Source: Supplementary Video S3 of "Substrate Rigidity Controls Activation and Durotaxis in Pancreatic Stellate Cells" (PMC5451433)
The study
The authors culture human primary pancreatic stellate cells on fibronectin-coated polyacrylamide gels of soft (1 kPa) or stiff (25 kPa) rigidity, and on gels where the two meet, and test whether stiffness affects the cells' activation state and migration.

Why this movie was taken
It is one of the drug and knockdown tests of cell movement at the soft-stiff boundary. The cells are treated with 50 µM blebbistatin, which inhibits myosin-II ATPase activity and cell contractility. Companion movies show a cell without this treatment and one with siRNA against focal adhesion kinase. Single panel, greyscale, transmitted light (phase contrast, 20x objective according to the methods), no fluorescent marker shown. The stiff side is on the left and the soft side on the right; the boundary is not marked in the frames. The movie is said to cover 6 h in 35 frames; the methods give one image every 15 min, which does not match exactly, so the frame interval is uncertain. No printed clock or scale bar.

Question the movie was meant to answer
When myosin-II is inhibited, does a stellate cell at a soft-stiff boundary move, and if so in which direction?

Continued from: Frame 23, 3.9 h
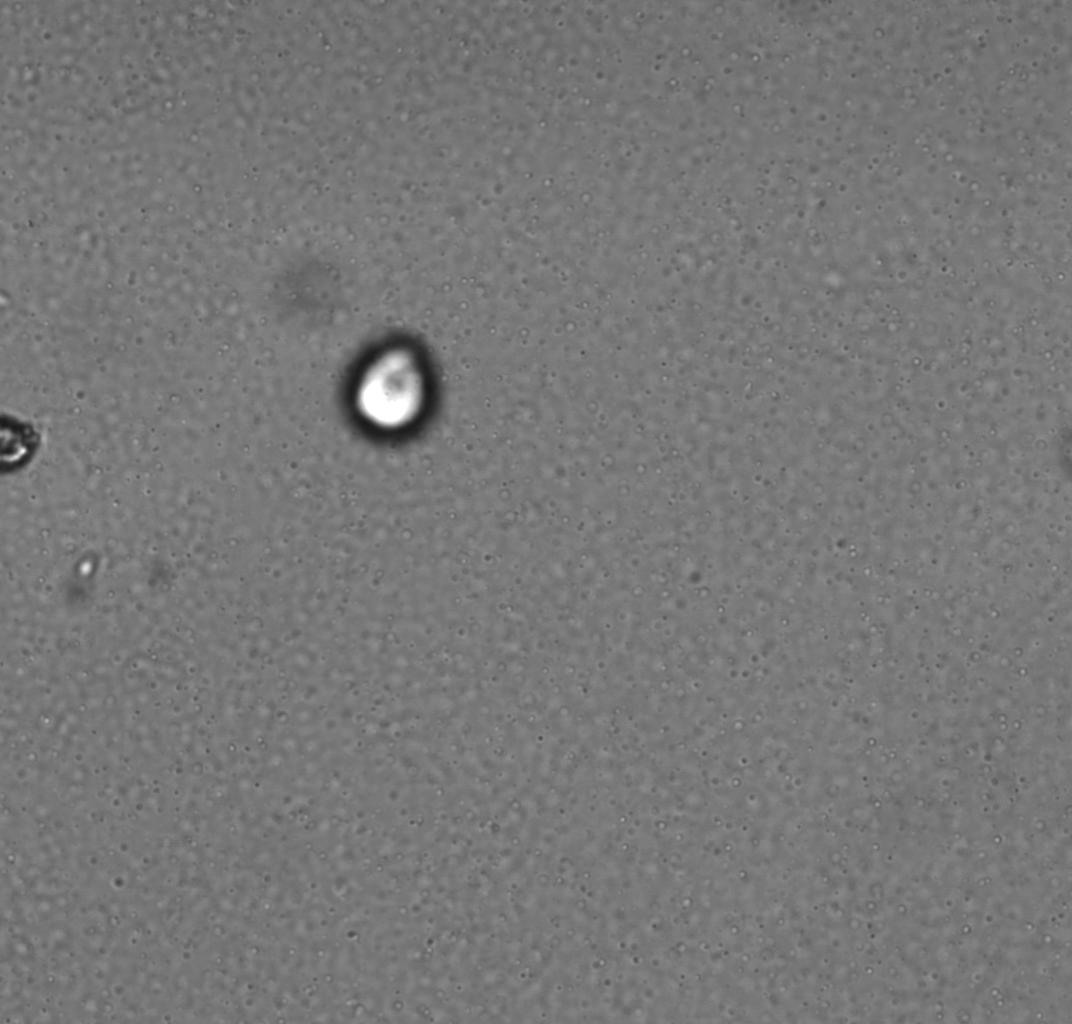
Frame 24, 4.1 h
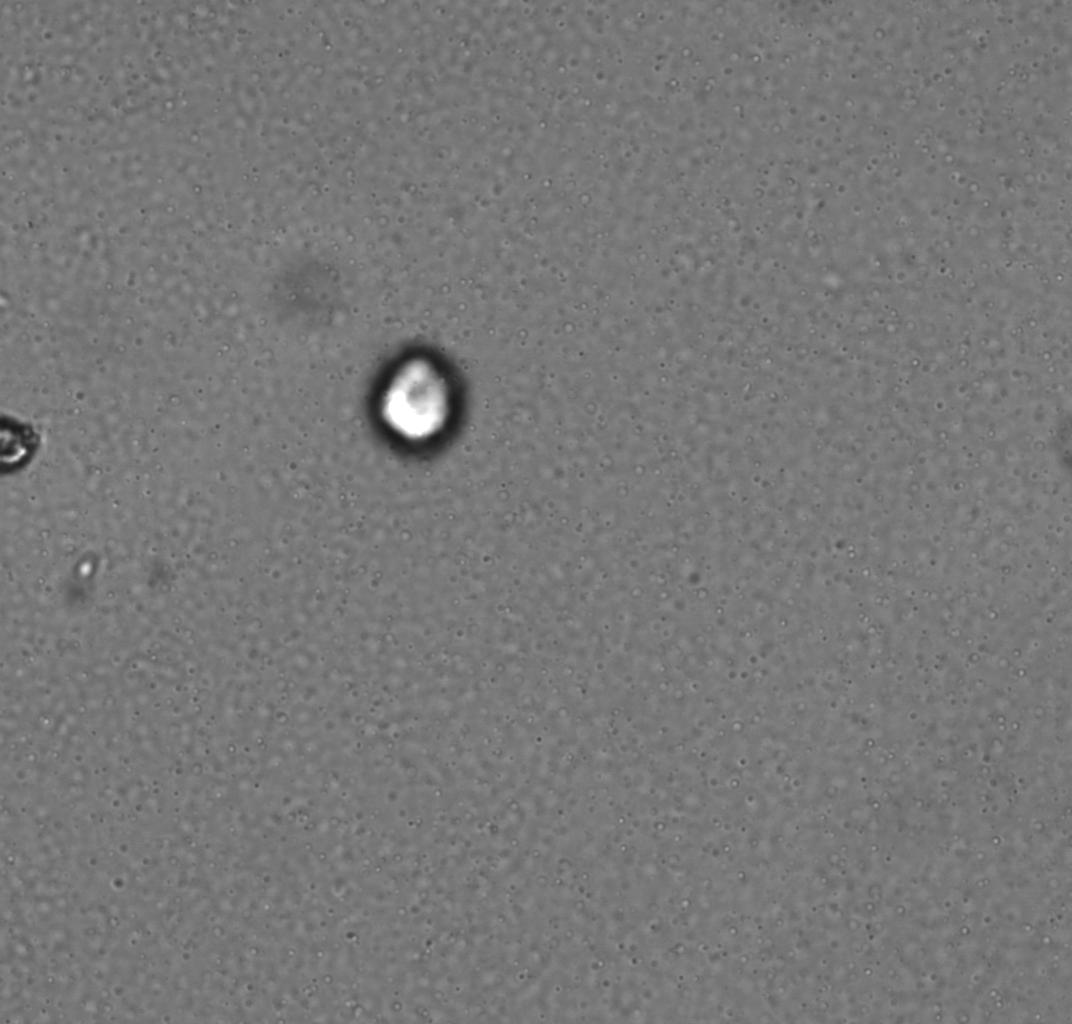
The cell makes its fifth softward step in a row, and moves as a nearly unchanged unit. Its stiff-facing and soft-facing edges both shift toward soft by about a third of its width, faster than in the last few steps, while marks on the gel hardly move. Both ends also slide along the boundary by about an eighth of the cell's length, away from the tapered end. That taper is therefore not a leading front, which weakens my idea that actin pushing there was helping to drive travel.

No lamella, trailing tether or stretched corner appears. Moving this far without deforming suggests very light attachment, as expected if adhesions mature poorly without myosin-II load; passive sliding now looks more plausible, though weak actin pushing beneath the thick body would be hidden. The taper and darker patch keep roughly the same arrangement, arguing against rolling. The softward run is lengthening, but may reflect drift rather than stiffness sensing.

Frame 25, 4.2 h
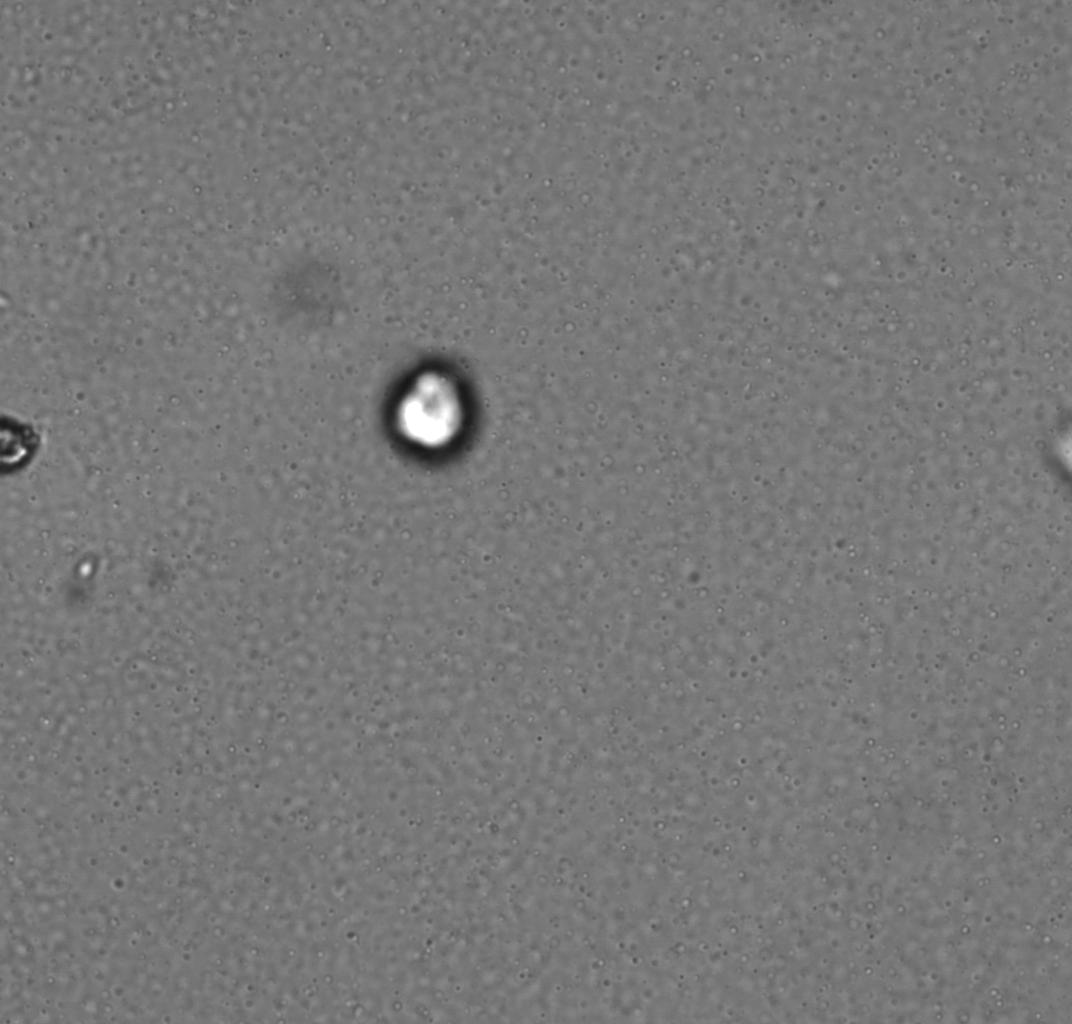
The cell takes a sixth softward step in a row, again sliding obliquely along the boundary with its tapered end behind. Its stiff-facing and soft-facing edges shift by about a fifth to a quarter of its width, less than in the last step, while marks on the gel and the dark-rimmed body at the stiff-side field edge stay put. That rules out gel drift, but not passive sliding of this lightly attached cell. Its rounding has also gone far: the visible body now covers only about half the area it did at 2.6 h, inside a very dark rim, so the cell is probably tall and touches little fibronectin.

The trailing taper has rounded into a small knob, with a notch on its stiff-facing flank. It resembles the lobe that led at 3.2–3.4 h, so this end may be a lasting thick region of the cell that leads or trails rather than a steering front. Local cortical reshaping or a little drag at a rear attachment could pinch it. The knob and darker patch keep their orientation, so rolling remains unlikely. Without a lamella, the persistent softward run still cannot be assigned to stiffness sensing.

Another cell or a floating body enters at the soft-side field edge, too far away for contact.

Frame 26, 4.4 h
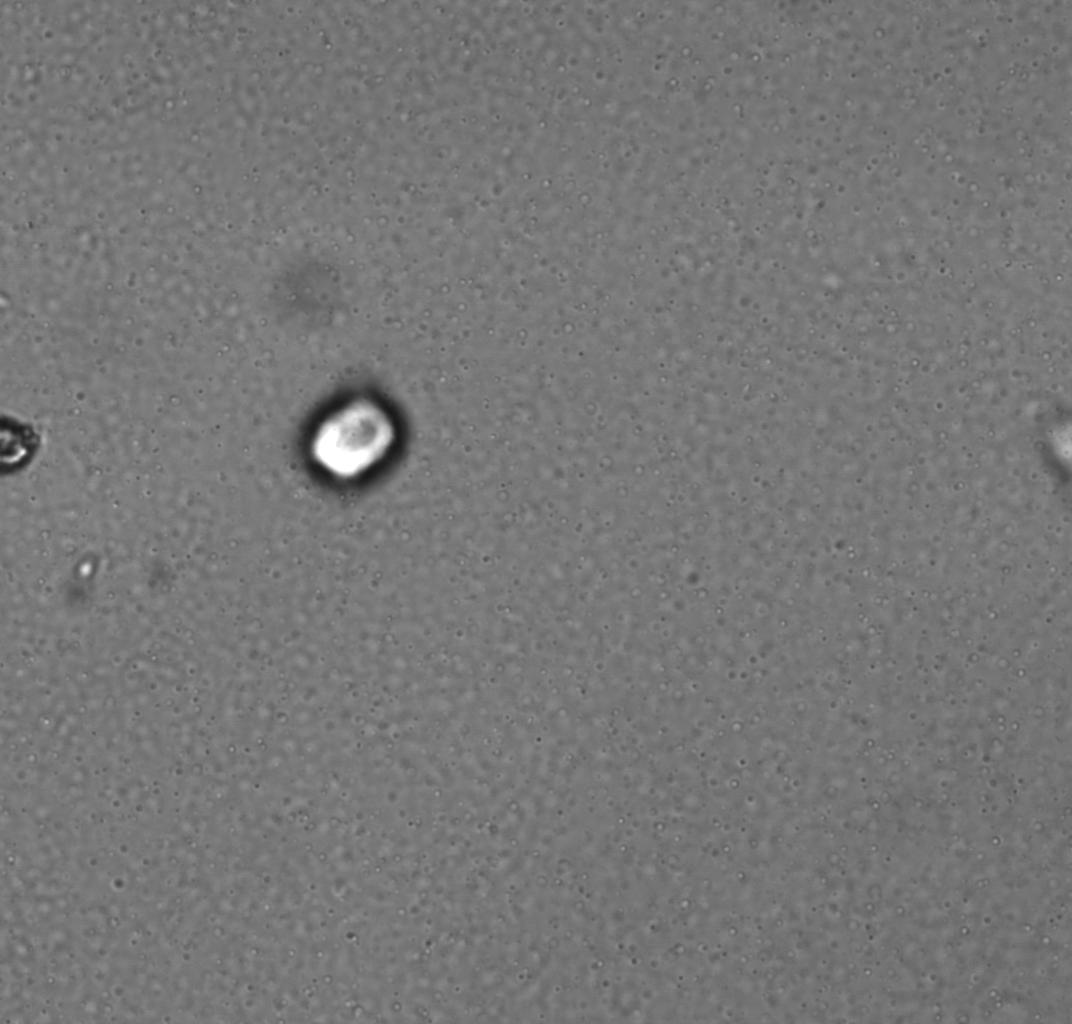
The cell abruptly reverses and jumps toward the stiff gel by about its own body width, its largest step so far, which undoes roughly nine-tenths of the six-step softward run since 3.2 h. It also travels obliquely along the boundary, while gel marks and the dark-rimmed body at the stiff-side edge stay put.

No lamella or trailing tether accompanies the jump. For a thick, refractile cell, this is unusually fast for adhesion-based crawling, so partial or complete detachment followed by sliding or rolling is a strong possibility. Poorly loaded adhesions under blebbistatin could allow that. An actin-driven protrusion with rapid recoil could also have come and gone between frames.

The knob and notch have disappeared and the cell is now an oblong, aligned roughly with its path. Its darker patch has enlarged and swung toward the soft-facing rear, so the cell has reshaped or rotated. My earlier argument against rolling does not hold for this step. Its direction alone is therefore weak evidence for durotaxis.

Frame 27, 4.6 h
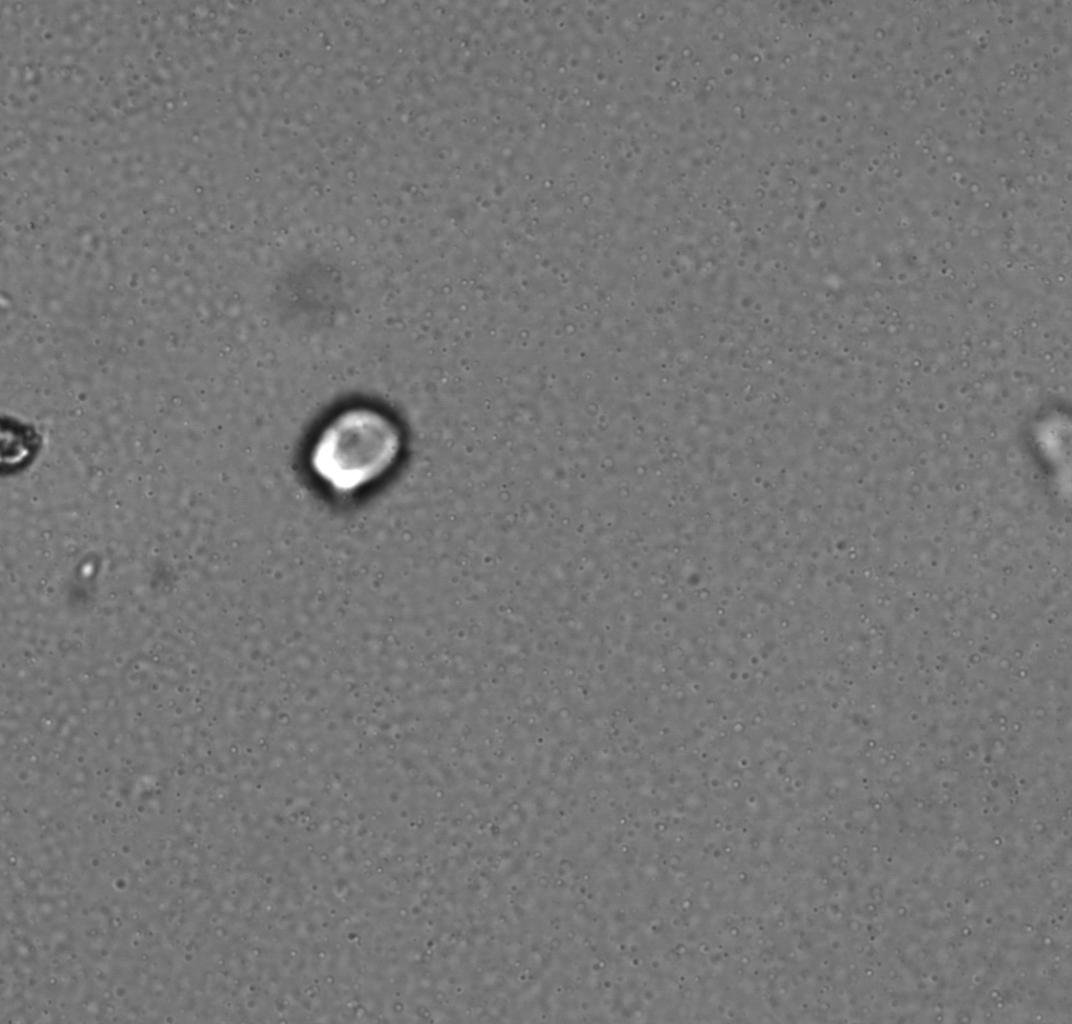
The cell stops its run toward the stiff gel and seems to settle back onto the matrix, so the large jump did not become sustained stiffward migration. Its stiff-facing edge holds almost still, while the soft-facing edge moves outward by only about a twentieth of its width, which is slight widening rather than a softward step. Both ends advance along the boundary by roughly a seventh of the cell's length, continuing that component of the last move.

A blunt tip with a notch on its stiff-facing flank now forms at the leading end, and a faint patch interrupts the dark border beyond it. This is probably a local actin-driven protrusion or a renewed attachment, though cortical reshaping could also pinch it. The darker interior patch spreads toward the centre, suggesting that the body is flattening there, but a slight change in height relative to focus is possible. The patch travels with the cell without swinging far, so continued rolling is less likely. With no broad lamella, grip still appears weak.

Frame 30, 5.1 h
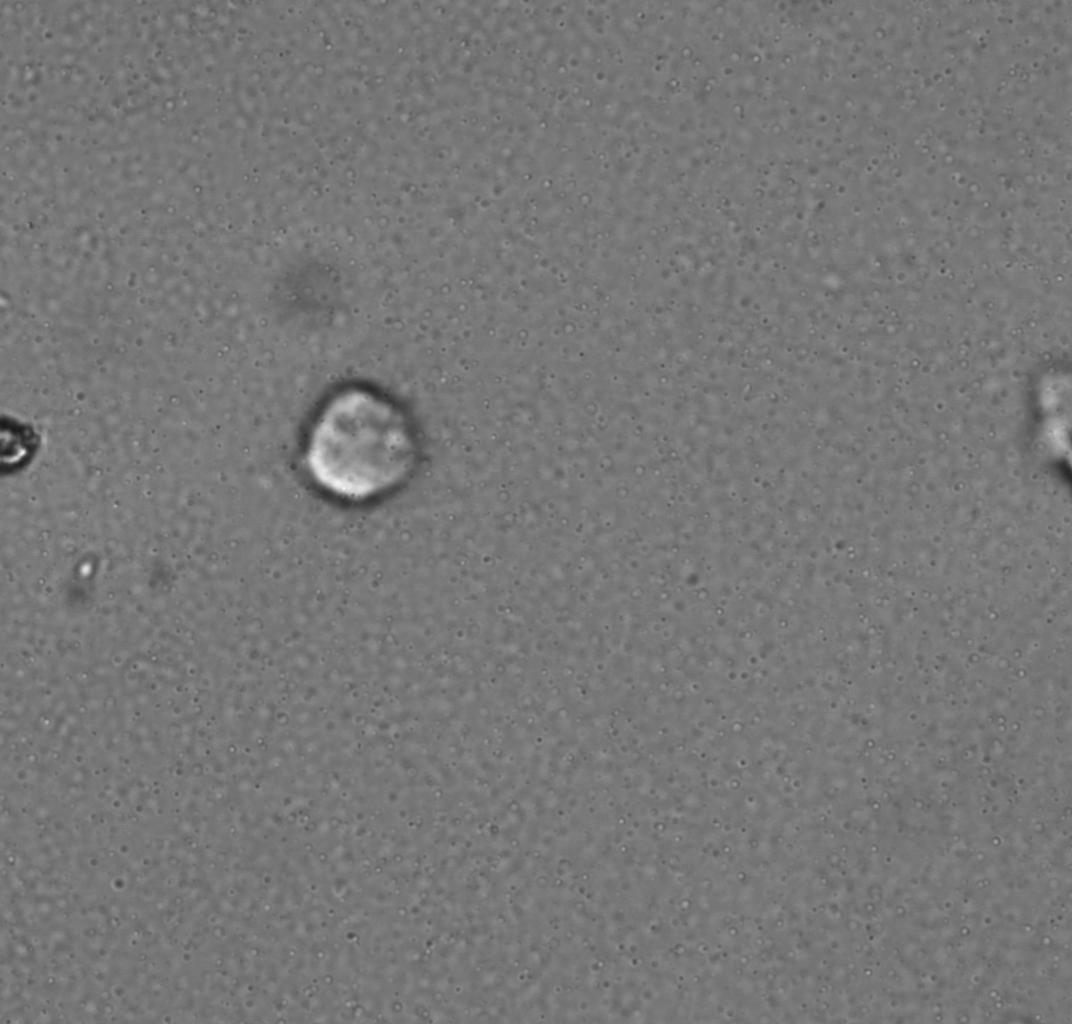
The cell now spreads in place on the fibronectin, growing steadily across the interval instead of taking another step. Its visible body has enlarged by roughly 60%, while its stiff-facing edge has barely moved. Most of the growth is at the soft-facing edge and at the end away from the former blunt tip, with only a little at the tip's own end, so the small shift of its centre comes from uneven spreading and not from migration.

The refractile rim dims progressively and internal detail, probably organelles, becomes visible across the body, while gel marks keep the same focus. This supports flattening over the focus change I allowed for at 4.6 h. Actin polymerisation probably pushes the margin outward as new integrin contacts form, which low cortical tension under blebbistatin would not prevent; swelling of a stressed cell could look similar.

The blunt tip has been absorbed into the rounded outline, so it did not become a leading front and the new margin grew mostly elsewhere. Grip is probably improving after the jump, but the cell remains unpolarised, and earlier spreading was lost.

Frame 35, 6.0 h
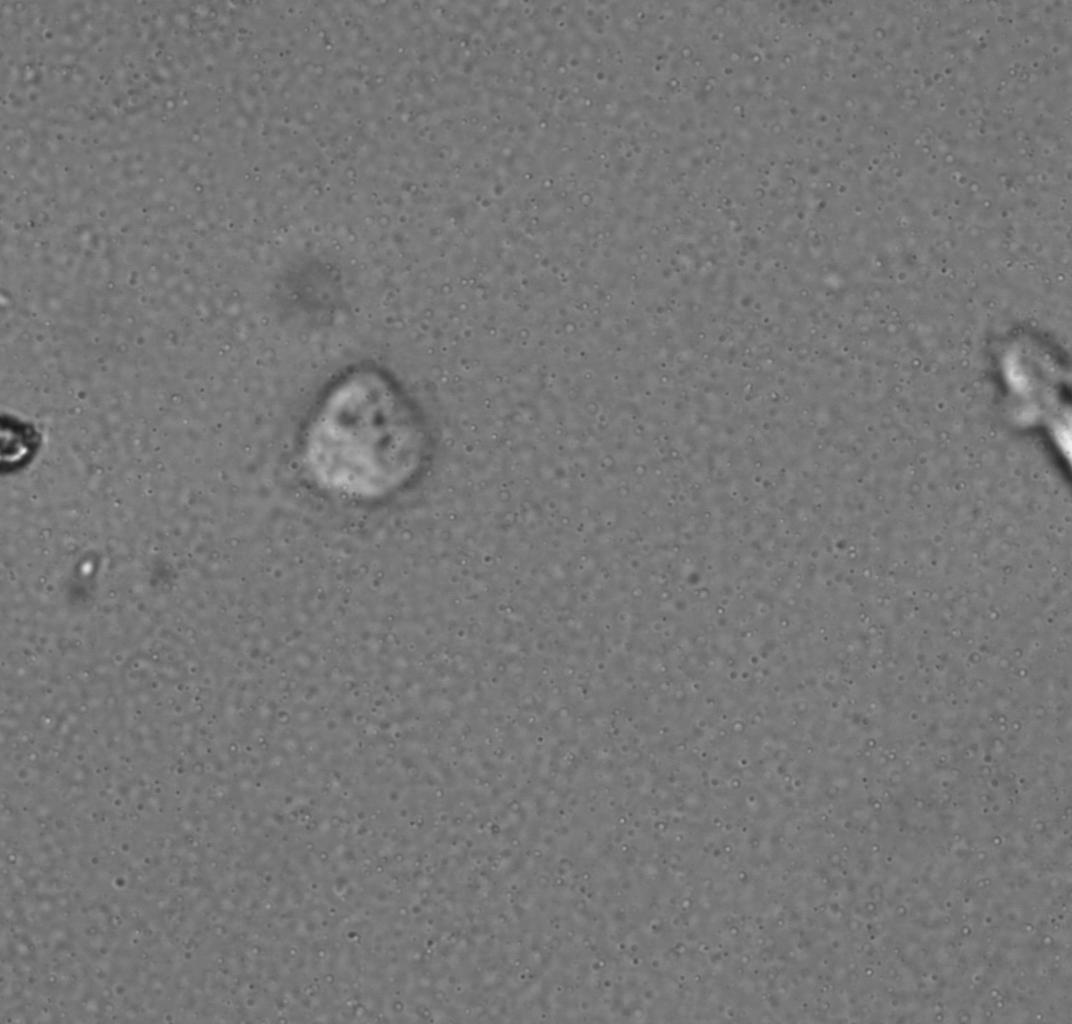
The cell keeps flattening in place, holding its spread for nearly an hour where the first spreading collapsed within a frame or two and the second, around 1.8–2.3 h, lasted about half an hour. Its stiff-facing edge stays fixed, while the soft-facing edge advances by up to a tenth of its width and one end along the boundary by nearly a fifth, forming a blunt taper. The rim keeps dimming as internal structures, including three dark spots (vacuoles or nucleoli, perhaps), sharpen, further supporting thinning over swelling. Actin polymerisation is probably pushing the margin out while integrin contacts accumulate despite low myosin-II load. With no trailing edge withdrawn, this is spreading, not softward migration.

The object at the soft-side field edge proves to be an elongated cell, correcting my doubt at 4.2 h: its ruffled end advances toward stiff and along the boundary. So sustained protrusion is possible in this drug-treated field, though its rear is out of view. A round body beside it appears once and vanishes, so it was probably floating.

The main cell's reversals end without a lasting stiffness bias, which fits impaired durotaxis but cannot prove it from one cell.

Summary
Stellate cells normally crawl by pushing out actin-rich edges, gripping fibronectin through integrins and pulling with myosin-II; that pull also loads adhesions and probes stiffness. With myosin-II inhibited, this cell still changed shape and position, but kept neither a front nor a direction. It went through three rounds of spreading. The first collapsed at once (0.2–0.7 h), followed by a brief stiffward excursion (1.1 h) and loss of that polarity (1.2 h). The second, with a drift toward soft, peaked near 2.1 h; then the cell moved toward stiff (2.3–3.0 h) and progressively rounded up, to less than half its 2.1 h area by 4.2 h, while it slid toward soft in six successive steps (3.2–4.2 h) without a broad lamella. After an abrupt stiffward jump of about one body width at 4.4 h it stopped travelling and spread a third time, staying spread from about 5.1 to 6.0 h. Poorly loaded, short-lived adhesions probably explain the unstable grip (in other cells, reducing myosin-II activity shortens focal adhesion lifetime [PMC3726642]), with actin pushing, elastic recoil and perhaps passive sliding supplying the movement. Adhesions, forces and residual myosin activity were not visible.

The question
The movie answers partly. The cell does move, but with no sustained direction: it lies nearest stiff at 3.2 h, nearest soft at 4.2 h, and ends at 6.0 h only about a sixth to a fifth of a body width stiffward of its 0.0 h position. Marks on the gel stay put, so these displacements are real. The untreated companion looks quite different: that cell draws out along the stiff–soft axis, travels more than half the field toward stiff in 6 h, and continues stiffward after a brief rounding. The cell with focal adhesion kinase knockdown stays mostly spread, changes shape with little net travel, and also rounds up once. So rounding is not specific to blebbistatin; what the blebbistatin cell lacks is elongation and a lasting direction. This fits a need for myosin-II in sensing or following stiffness. It cannot prove that: there is one cell per condition, the boundary is unmarked, the frame interval is uncertain, and some steps, especially at 4.4 h, may be sliding or rolling rather than crawling.

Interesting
1. After the first spreading, the cell moved most per frame when compact (largest at 4.1–4.4 h) and least when spread (1.8–2.1 h and 5.1–6.0 h). Weak adhesion may permit passive movement. Moderately sure of the association in this one cell, although the first spreading (0.2–0.7 h) does not follow it; unsure of the cause. Test: image paxillin and traction beads at shorter intervals, with gentle flow to reveal sliding.

2. Spreading lasted longer each time: a frame or two, then about half an hour, then nearly an hour to the end of the movie. Adhesions may slowly accumulate without much myosin load, or drug exposure may fall: at 50–100 µM blebbistatin precipitates and its dissolved concentration drops toward about 9 µM in two hours, and it is light-sensitive below 500 nm [PMC4886532], though 9 µM should still inhibit non-muscle myosin-II. The lengthening is clear, the cause a guess. The long rounding before the last spreading could also be stress or a failed division. Test: use a soluble, photostable derivative such as para-aminoblebbistatin, and measure traction, viability and DNA content.

3. An elongated neighbour entering from the soft-side field edge kept extending its ruffled end toward stiff and along the boundary by 6.0 h. Already-spread cells may keep polarity under the drug, perhaps through Rac-driven actin assembly. Low confidence: one partly visible cell. Test: track many cells sorted by initial shape, on boundary and uniform gels, with Rac or Arp2/3 inhibition.

